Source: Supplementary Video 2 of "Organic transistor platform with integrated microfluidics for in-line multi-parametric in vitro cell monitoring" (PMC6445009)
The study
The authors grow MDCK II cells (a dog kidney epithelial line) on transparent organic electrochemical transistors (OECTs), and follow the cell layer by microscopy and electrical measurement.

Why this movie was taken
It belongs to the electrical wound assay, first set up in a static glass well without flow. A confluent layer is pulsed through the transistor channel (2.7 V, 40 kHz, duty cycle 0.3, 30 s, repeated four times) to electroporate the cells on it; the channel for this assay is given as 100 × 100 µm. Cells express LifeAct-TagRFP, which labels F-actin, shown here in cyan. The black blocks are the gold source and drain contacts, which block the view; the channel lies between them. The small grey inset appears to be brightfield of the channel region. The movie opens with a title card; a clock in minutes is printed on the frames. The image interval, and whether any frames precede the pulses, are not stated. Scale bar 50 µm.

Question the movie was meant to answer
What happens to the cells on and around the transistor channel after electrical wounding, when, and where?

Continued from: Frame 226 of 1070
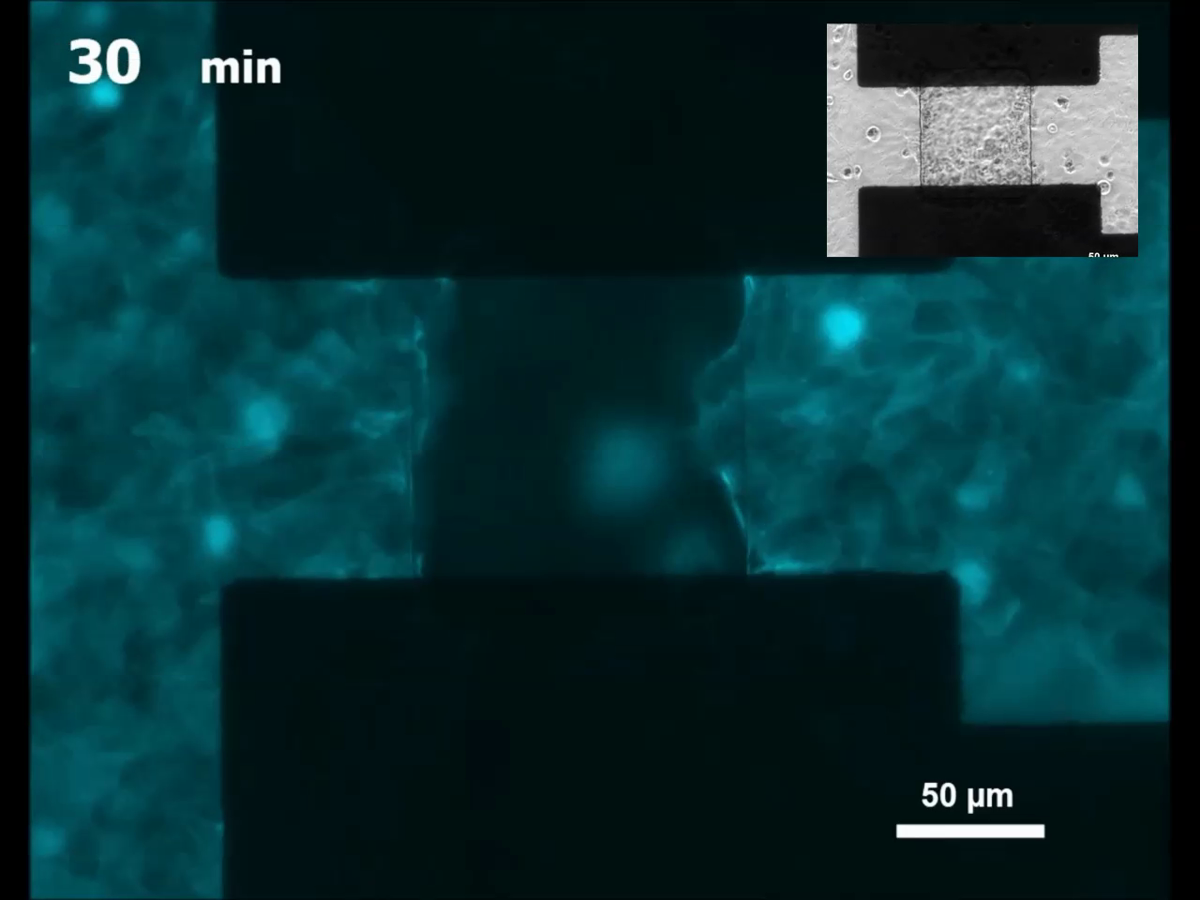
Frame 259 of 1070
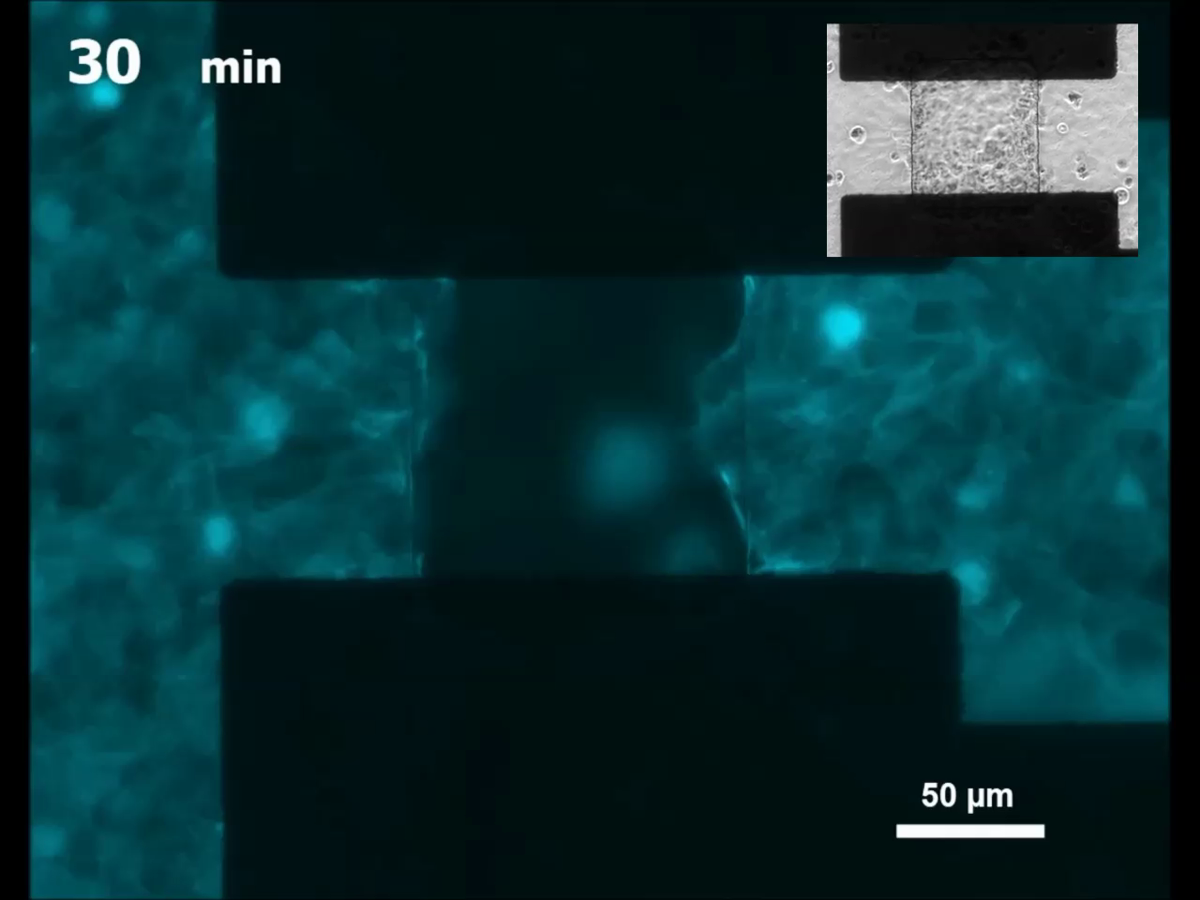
The MDCK II sheet shows no further closure here: the clock stays at 30 min and the lobes, the straight F-actin-rich edge and the opposite margin all hold their positions, so this is again probably one held image with only the brightfield view being enlarged. It does not mean the cells have paused.

The enlarged view helps with the round cells outside the wound. The bright one newly seen at 30 min, and another on the opposite flank, appear to coincide with round, refractile bodies. They are therefore probably intact, rounded cells with a dense actin cortex, as in mitosis or early shedding. Other refractile bodies, including a cluster near an arched dim patch, lack a matching strong LifeAct signal. They are possibly dying cells that have lost probe, or low expressers, so the dim patches may not all be open breaks. Inside the channel the granular remains still reach both film borders, so neither flank has visibly cleared them.

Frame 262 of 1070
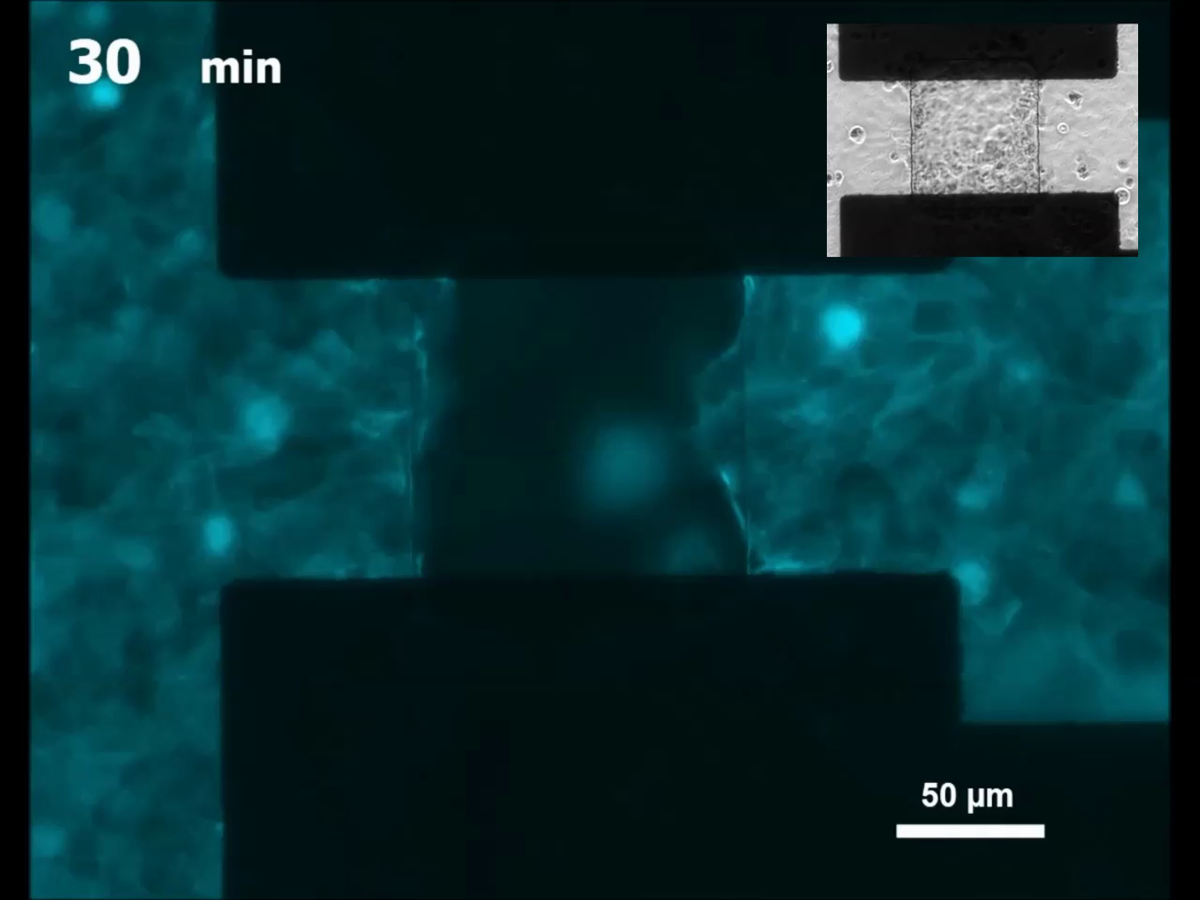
The MDCK II sheet does not change here: the clock stays at 30 min, and the leading lobes, the straight F-actin-rich edge and the opposite margin all keep their positions. This is still probably one held image, so it adds nothing about closure rate or whether the front has paused.

The held view does help with the blurred body in the channel. Its LifeAct glow coincides with a darker, coarse clump among the granular remains in brightfield, at about the same position between the film edges and the contacts. It is therefore probably a real cell or cluster lying above the focal plane, perhaps rounded up or piled on the remains, that still holds some probe. Retained signal does not prove that it is alive. A second, fainter blurred body beside the straight edge may be similar, but has no distinct brightfield match.

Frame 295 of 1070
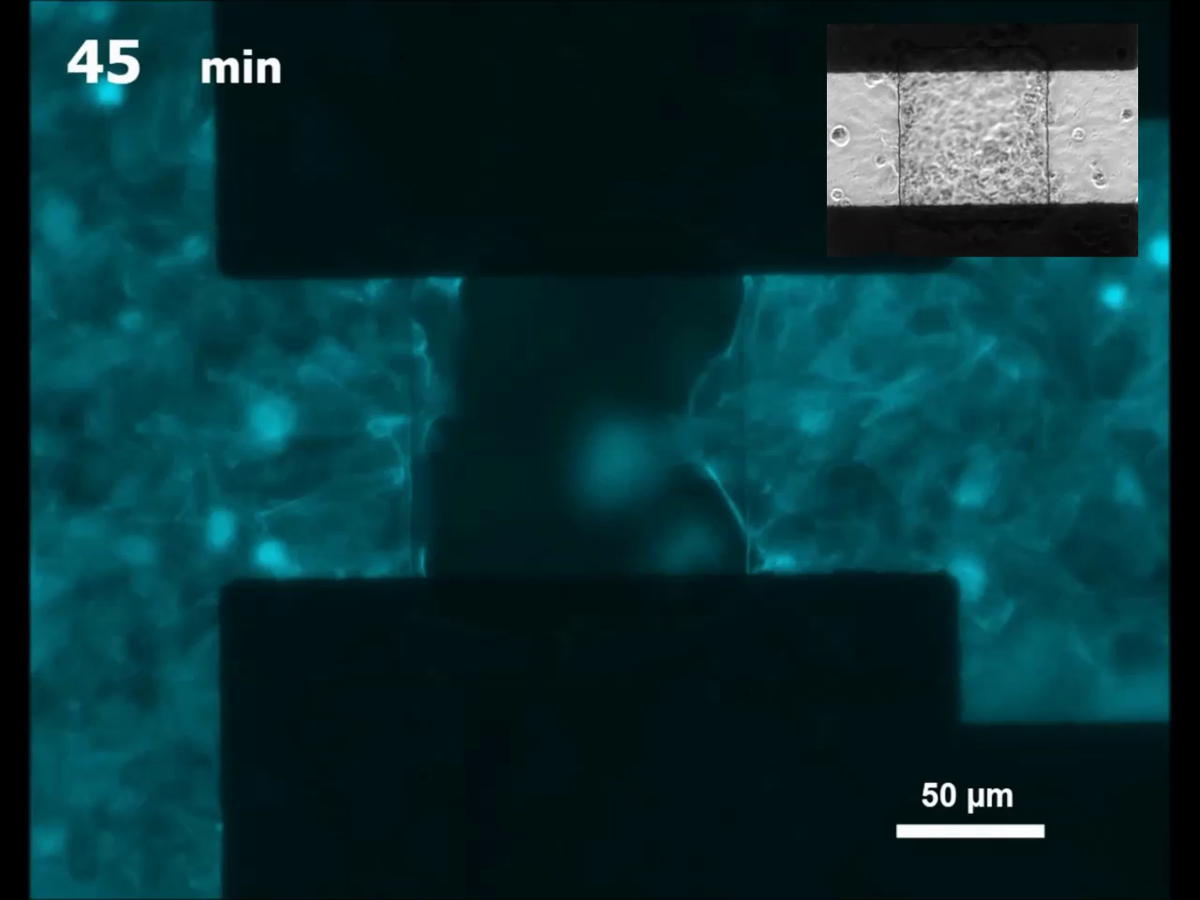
The MDCK II sheet is still closing by 45 min, but unevenly and more slowly. The leading lobes have added only about 3 µm (roughly 0.2 µm/min, against 0.5 before), and the opposite flank about 4 µm, mostly along its upper half. Remains in the path, or tension from cells still anchored behind, may be holding the front back.

The F-actin-rich straight edge is now a longer, thinner and more continuous strand. Its inner end has moved into the channel with the lobes while its outer end stays at the film border, which suits an actomyosin cable stretched between anchored and crawling cells. Crawling with local cable tension therefore fits better than either alone. A faint haze from the lobe now reaches the blurred body, but contact between them is uncertain.

The bright round cell seen at 30 min has gone without leaving an obvious daughter pair, while two others appear farther from the wound. It was probably a loose, shed cell, so mitosis now looks less likely.

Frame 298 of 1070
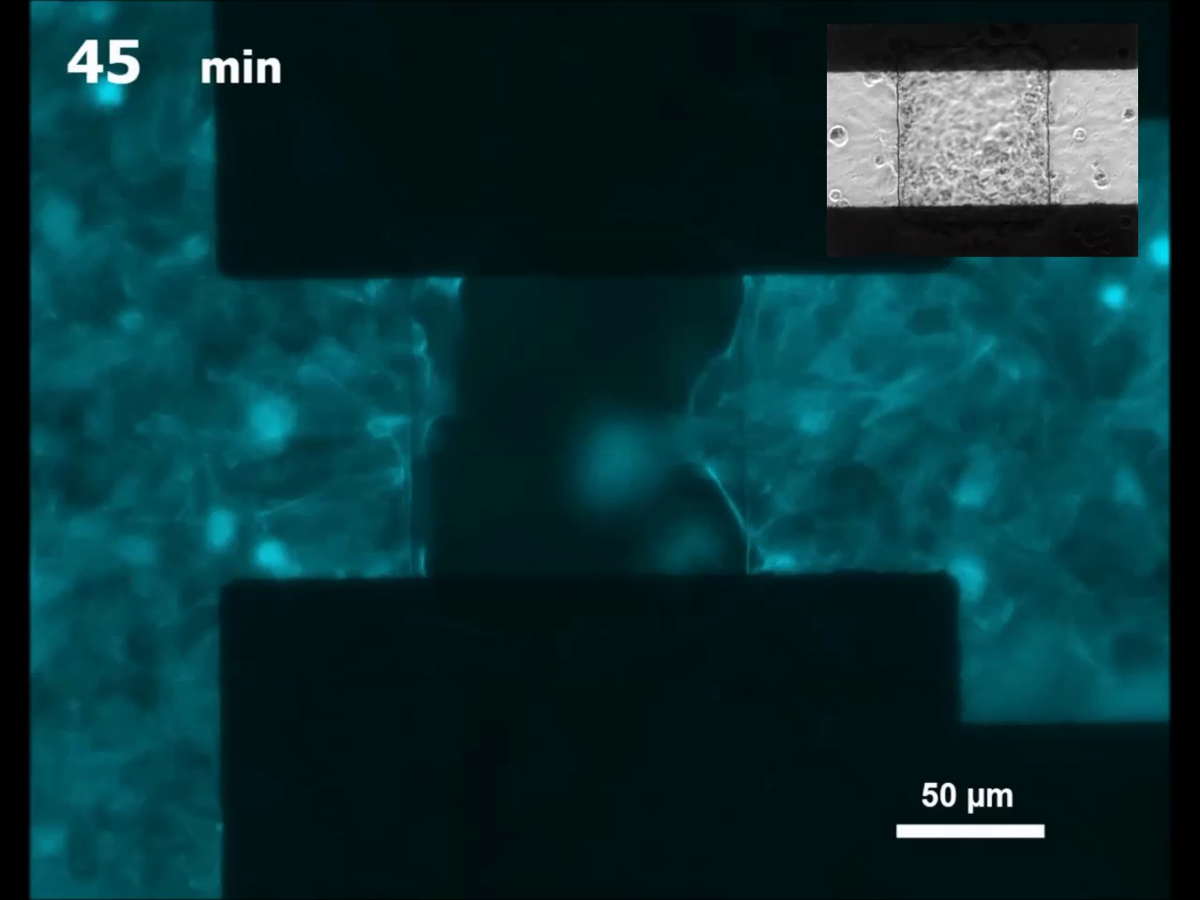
The MDCK II sheet does not visibly change here: the clock stays at 45 min, and the crawling lobes, the cable-like F-actin strand and the opposite margin all keep their places. This is probably one held image, so it cannot show whether closure has slowed further. The slight shift in the brightfield view is not cell movement.

The held view does support the earlier reading of the blurred LifeAct-positive body, which still coincides with the coarse clump among the granular remains. A loose cell would probably have drifted, as the bright round cell outside the wound seems to have done, so this one is probably still tethered to the remains or to other cells. Whether it is alive is still unknown.

On the opposite flank, the more advanced upper half ends in a step, about 10 µm ahead of the lower half. Neighbouring cells there are probably advancing semi-independently, with local remains or adhesion setting their pace.

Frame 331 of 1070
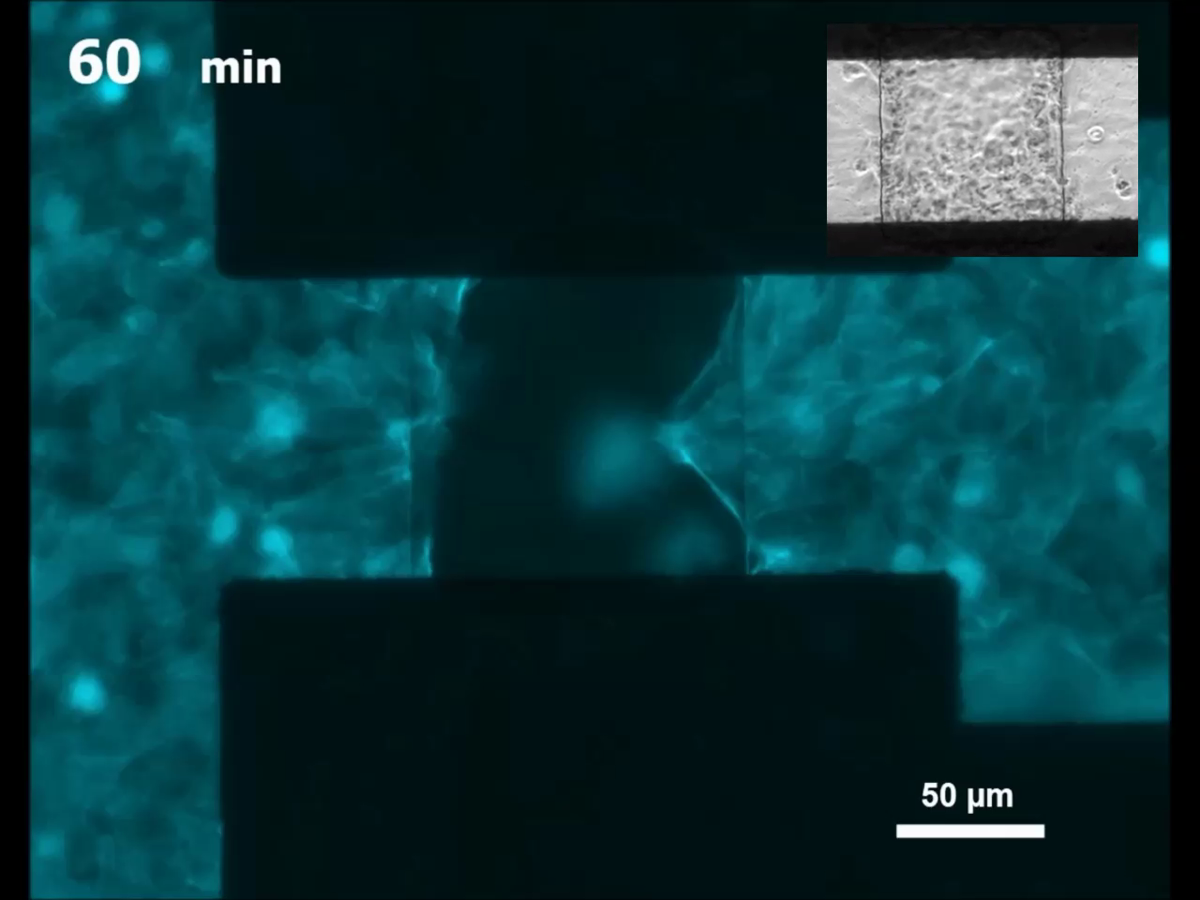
The MDCK II front has regained speed by 60 min, but only at one point. The broad lobes have become a wedge whose bright, F-actin-rich tip lies about 10 µm farther into the channel (roughly 0.6 µm/min), so the slowing at 45 min was temporary. Its flanks are now nearly straight strands: one is the existing cable-like strand, and the other replaces the outward bow and has hardly advanced. Contracting actomyosin probably holds these edges taut while the tip crawls, as leader cells do in other epithelia. However, the tip points at the blurred body, which has barely moved, so attachment to it could also pull the wedge out.

On the opposite flank the step has mostly smoothed into a gentle curve, with little net advance. This weakens the earlier suggestion of semi-independent advance; shared junctional tension is probably evening the margin. Granular remains persist ahead.

Farther away, one bright round cell has gone and another has appeared, consistent with drifting shed cells.

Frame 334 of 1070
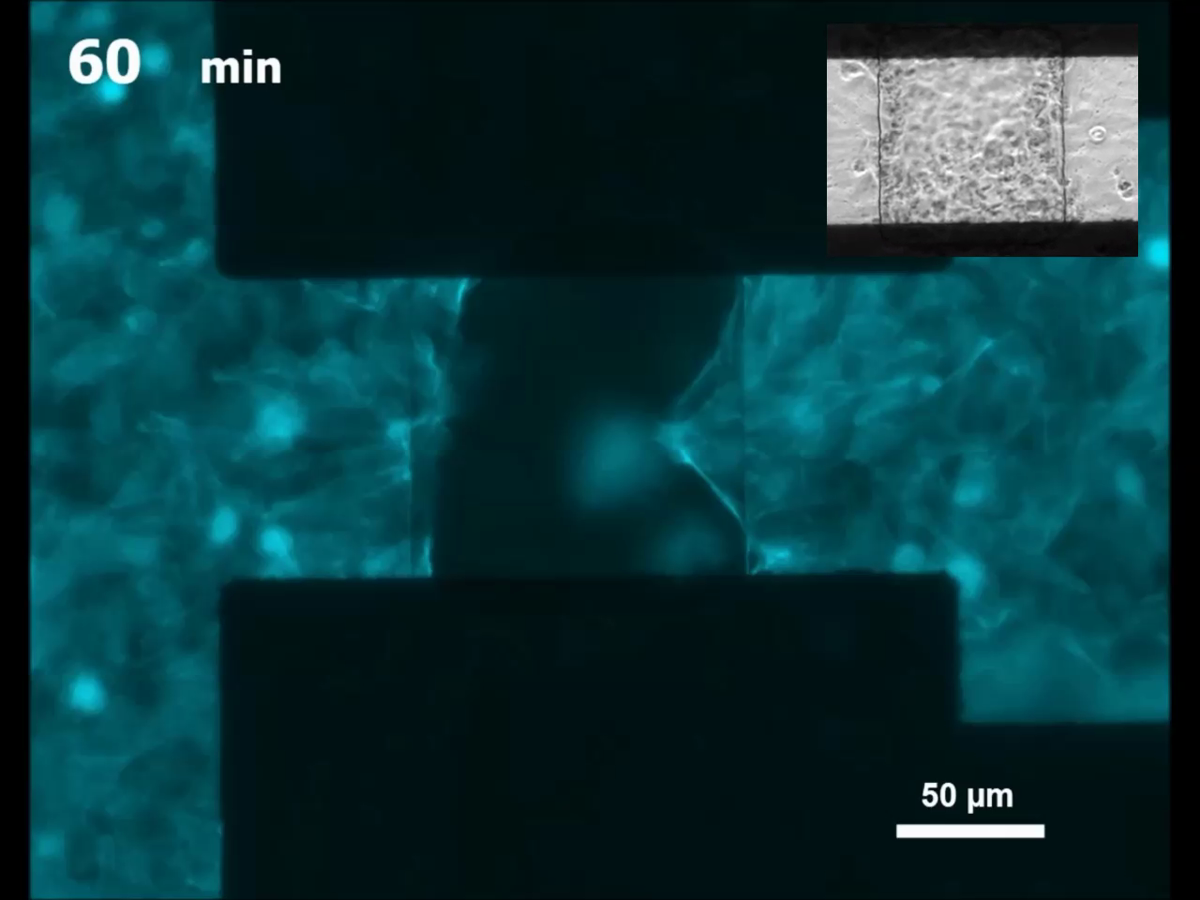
The MDCK II sheet does not visibly change here: the clock stays at 60 min, and the wedge tip, its taut F-actin-rich flanks and the opposite margin all hold position. This is probably one held image while the brightfield view begins to enlarge, so it does not show the front stalling.

The held view does show how uneven repair is after an hour. The living margins are about 70 µm apart at the wedge tip, but still about 105 µm apart beside the lower contact, where cells have barely left the film border. Most of the channel therefore remains uncovered, and granular remains still fill it in brightfield. Closure is probably limited by how many border cells can crawl, with the straight flanks lagging until the tip draws them in. The tip almost touches the blurred body's glow, but that body is out of focus, so attachment remains unproven.

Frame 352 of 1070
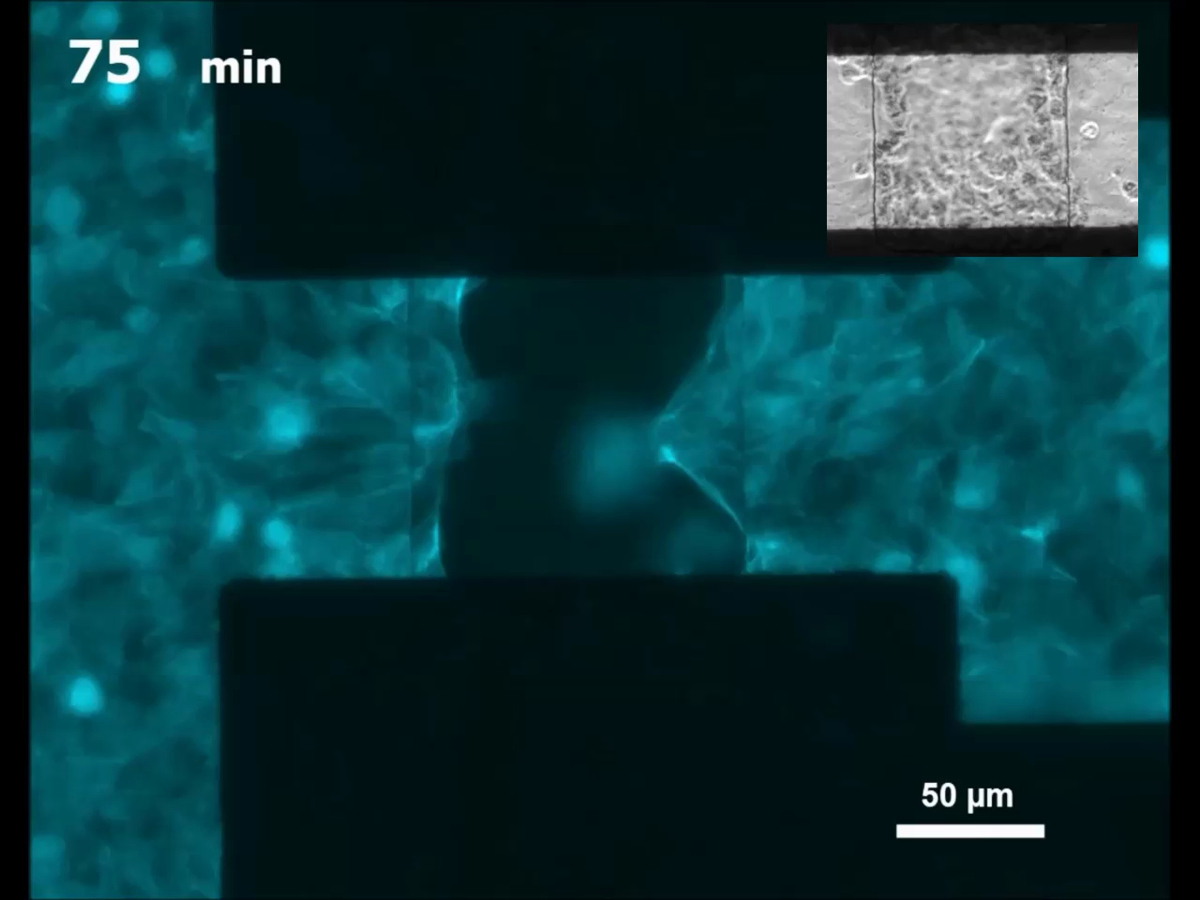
The MDCK II front now closes by filling in behind its leader rather than by extending it. By 75 min the wedge tip has gained no more than about 2 µm, but its upper flank, almost stationary at 60 min, has moved about 5 µm into the channel near the upper contact, and cell outlines now show behind it. Follower cells are probably being drawn in through shared junctions. The lower, F-actin-rich strand keeps its outer end at the film border and stays straight, which suits a tense cable that resists or only slowly redirects the cells behind it.

The tip stopped where it meets the blurred body's glow, and that body has not moved, so it could be an obstacle as easily as an anchor.

On the opposite flank, cells have advanced about 3-4 µm, and an arched F-actin band now lies inside the film border, probably a rebuilt cortex or junctional belt. A new star-shaped actin focus far from the wound may be neighbours closing around a lost cell.

